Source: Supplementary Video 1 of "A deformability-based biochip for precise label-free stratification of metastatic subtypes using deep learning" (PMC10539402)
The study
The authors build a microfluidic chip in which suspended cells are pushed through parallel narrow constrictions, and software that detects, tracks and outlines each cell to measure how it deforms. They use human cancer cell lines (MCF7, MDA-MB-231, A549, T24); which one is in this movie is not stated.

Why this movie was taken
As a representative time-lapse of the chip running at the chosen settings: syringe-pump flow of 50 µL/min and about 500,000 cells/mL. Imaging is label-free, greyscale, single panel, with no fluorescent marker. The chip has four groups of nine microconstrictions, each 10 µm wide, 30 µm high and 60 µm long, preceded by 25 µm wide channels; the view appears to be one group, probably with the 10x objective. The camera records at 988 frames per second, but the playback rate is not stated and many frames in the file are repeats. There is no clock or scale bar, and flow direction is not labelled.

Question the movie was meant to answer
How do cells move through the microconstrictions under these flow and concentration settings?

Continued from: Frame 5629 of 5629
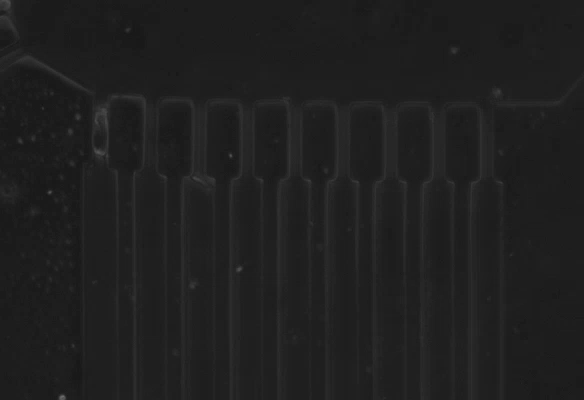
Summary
Pump-driven flow carries suspended cancer cells, round and mostly about 15 to 18 µm across with some above 20 µm, along wide channels into 10 µm gaps. The side walls stretch single cells to about 20 to 35 µm, and they are swept into the chamber. The actin cortex and cytoplasm probably yield passively, since passage at this flow should take milliseconds; no nucleus is visible. Times are frame numbers, because the file has no clock.

The first gap holds a trapped body from frame 1 to the end, without measurable shift. From about frame 190 cells keep appearing, with squeezed cells first caught at 441 and 501 and then throughout. Cells are followed forward through the fourth gap (2341 to 2361), the third (2421 to 2431) and the eighth (2591 to 2601 and 3011 to 3031). A strand lodges at the third entrance at about 3651. A slow train or clump passes that gap from 4421 to 4441 and is gone by 4451. Sparse cells and a doublet (5271) follow to the end.

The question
Largely answered in pattern, not in absolute speed. Cells arrive sparsely, averaging about a quarter of a cell in view against roughly one expected at the nominal concentration. They elongate in the gap and clear without lasting arrest. Eleven successive-view pairs within a lane all advance toward the chamber, whereas pairs several views apart show no consistent order. Passage is usually single, but doublets (2921, 5271), long banded bodies (901, 2421, 5491) and the train at 4421 show that cells sometimes go in tandem. Delivery is uneven: the ninth lane takes over a third of the sightings in channels and gaps, and the first and second lanes none. Transit time and true arrival rate cannot be measured, because most cells appear in only one view and the playback rate is unknown. Moving cells do not hold still across views ten frames apart, so the waits are not just repeated frames.

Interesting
The constriction appears to hold cells back, chiefly at entry. Cells are seen in gaps about 0.7 times as often as in the visible wide channels, against about 0.14 if they moved with the fluid, and about twice as often at the entrance as at the exit (20 against 8 views). HeLa cells also entered a 7 µm channel slowly and then moved fast (PMC6255798). Confidence is good for slowing, moderate for entry as the cause, since out-of-focus channel cells may be undercounted and the entrance bias is only marginal without the strand-affected views. Actin disruption eased passage of MCF7 cells in another chip (PMC4585905), and models make the nucleus limit deformation (PMC10366299). Time cells in the unrepeated recording, with nuclear dye, comparing actin disruption with lamin A/C depletion.

Cells in the chamber are more oval than those in the wide channels (median length to width about 1.4 against 1.2). This could be unfinished recovery after a squeeze, or shaping by flow; focus differs between the two places. Confidence is low to moderate. Track each cell's shape from before entry until well after exit.

The first-gap body resists pressure that clears other cells, and the third-gap strand persists while cells still pass. They may be a large or adherent cell or clump, and a fibre or DNA from damaged cells. Retention is certain, identity is not. The second lane, next to the blocked one, also receives no cells, which hints at an upstream obstruction or skewed delivery. Stain for viability, membrane and DNA, and image the channel inlets.

